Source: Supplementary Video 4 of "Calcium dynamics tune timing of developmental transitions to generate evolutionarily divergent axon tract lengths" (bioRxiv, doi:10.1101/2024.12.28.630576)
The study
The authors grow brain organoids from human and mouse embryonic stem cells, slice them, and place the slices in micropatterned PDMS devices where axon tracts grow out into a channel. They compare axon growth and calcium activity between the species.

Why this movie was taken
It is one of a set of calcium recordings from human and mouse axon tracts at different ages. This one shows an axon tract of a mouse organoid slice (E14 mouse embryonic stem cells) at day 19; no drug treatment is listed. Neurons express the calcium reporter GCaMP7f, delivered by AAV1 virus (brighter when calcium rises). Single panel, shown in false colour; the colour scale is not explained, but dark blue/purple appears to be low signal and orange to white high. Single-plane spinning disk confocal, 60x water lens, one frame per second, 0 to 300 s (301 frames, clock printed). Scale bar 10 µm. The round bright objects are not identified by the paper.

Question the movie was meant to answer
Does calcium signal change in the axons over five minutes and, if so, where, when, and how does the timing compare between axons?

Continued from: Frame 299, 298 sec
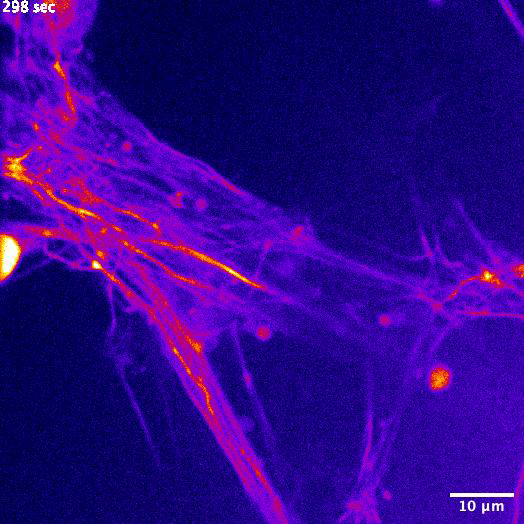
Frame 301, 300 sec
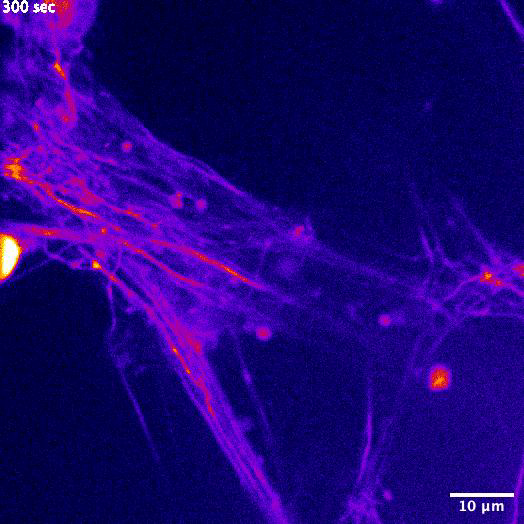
The axons clear the third volley's calcium and no fourth volley appears, although one was due near 300 s. GCaMP7f signal falls at 299 s and again at 300 s across the tract, fascicle, distal strands and lone axons, with no shaft rising on its own. The parent neurons probably stayed silent together, as after the third volley of the first train. Because the recording stops here, a volley even one second late would be missed, so a three-volley limit remains a guess.

The brightest mid-tract axons and the lower-edge compact body dim too but stay above their neighbours, so part of their excess was residual calcium. The process beside the very bright body fades least, again outlasting most shafts.

Over five minutes, then, these axons show two activity patterns: two shared bursts about 174 s apart, each of three volleys that begin about 4 s apart, and separate, smaller events in single processes, which became sparse for a minute or more after the first burst. The shared timing suggests common network drive, but one frame per second cannot show which axons lead.

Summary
These mouse axons carry signals from neurons in the organoid slice. Spikes admit calcium, which brightens GCaMP7f, and the axons clear it over the next seconds. For most of the movie the tract was near rest, while single elements fired at separate times. The process beside the very bright body rose near 13, 44, 69, 88–98 and 113 s, usually with a distant strand, and a patch at the tract's entry flashed for about one second at a time. At 114–115 s calcium rose across the tract, fascicle, distal strands and lone axons, and two more volleys began at 118 and 122 s. Separate activity then thinned out: the patch fell silent from 146 to 199 s, and the process from about 134 to 218 s. Both were active again before the population fired once more, with volleys starting at 288, 292 and 296 s. By 300 s most axons were clearing the last of this calcium. The parent neurons are probably linked in a network that bursts infrequently and then recovers. Uneven participation and round bodies that do not follow the volleys make a focus or illumination artefact unlikely.

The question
Yes, calcium changes in the axons, and this movie shows where and when clearly. Shared rises fill the tract, fascicle and distal strands, with onsets at 114, 118 and 122 s and at 288, 292 and 296 s. No shared volley occurs between these trains. Outside them, separate elements rise: the process at 69, 96, 226, 267 and 280 s, paired thin fibres at 33, 160 and 251 s, and one fascicle axon at 195–196 s. Some of these overlap, as when process, patch and distal strand rose together at 68 s. Timing between axons is answered only partly. Within shared volleys, most axons rise and fall within about one second of each other, with uneven strength; the process starts slightly late in both trains and falls more slowly. One frame per second cannot show which axon leads, the conduction direction or single spikes, and isolated spikes may be missed.

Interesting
1. Both bursts had three volleys that began 4 s apart, to the nearest second. In cultured cortical networks, series of volleys separated by long silences were modelled with fast synaptic depression plus slower adaptation (PMC3795681), and the same may apply here. The spacing is well supported, but a three-volley limit is a guess, since the movie ends 4 s after the last onset. Longer, faster recordings with synaptic or potassium-channel blockers would test this.

2. After the first burst the process was silent for some 80 s and the patch for 53 s, although its earlier gaps were at most 19 s. A burst may leave neurons less excitable for a minute or so. I am fairly sure of the pauses, but one burst cannot establish the cause. Recording many burst cycles, or evoking bursts by optical stimulation, would test it.

3. The process and a strand nearly 70 µm away rose and fell in step outside the bursts. They are probably one axon partly out of focus, or two axons sharing drive. The process fired alone before both bursts yet joined each slightly late, so a trigger role is unlikely. A volume scan or sparse labelling, with faster imaging, would distinguish these.

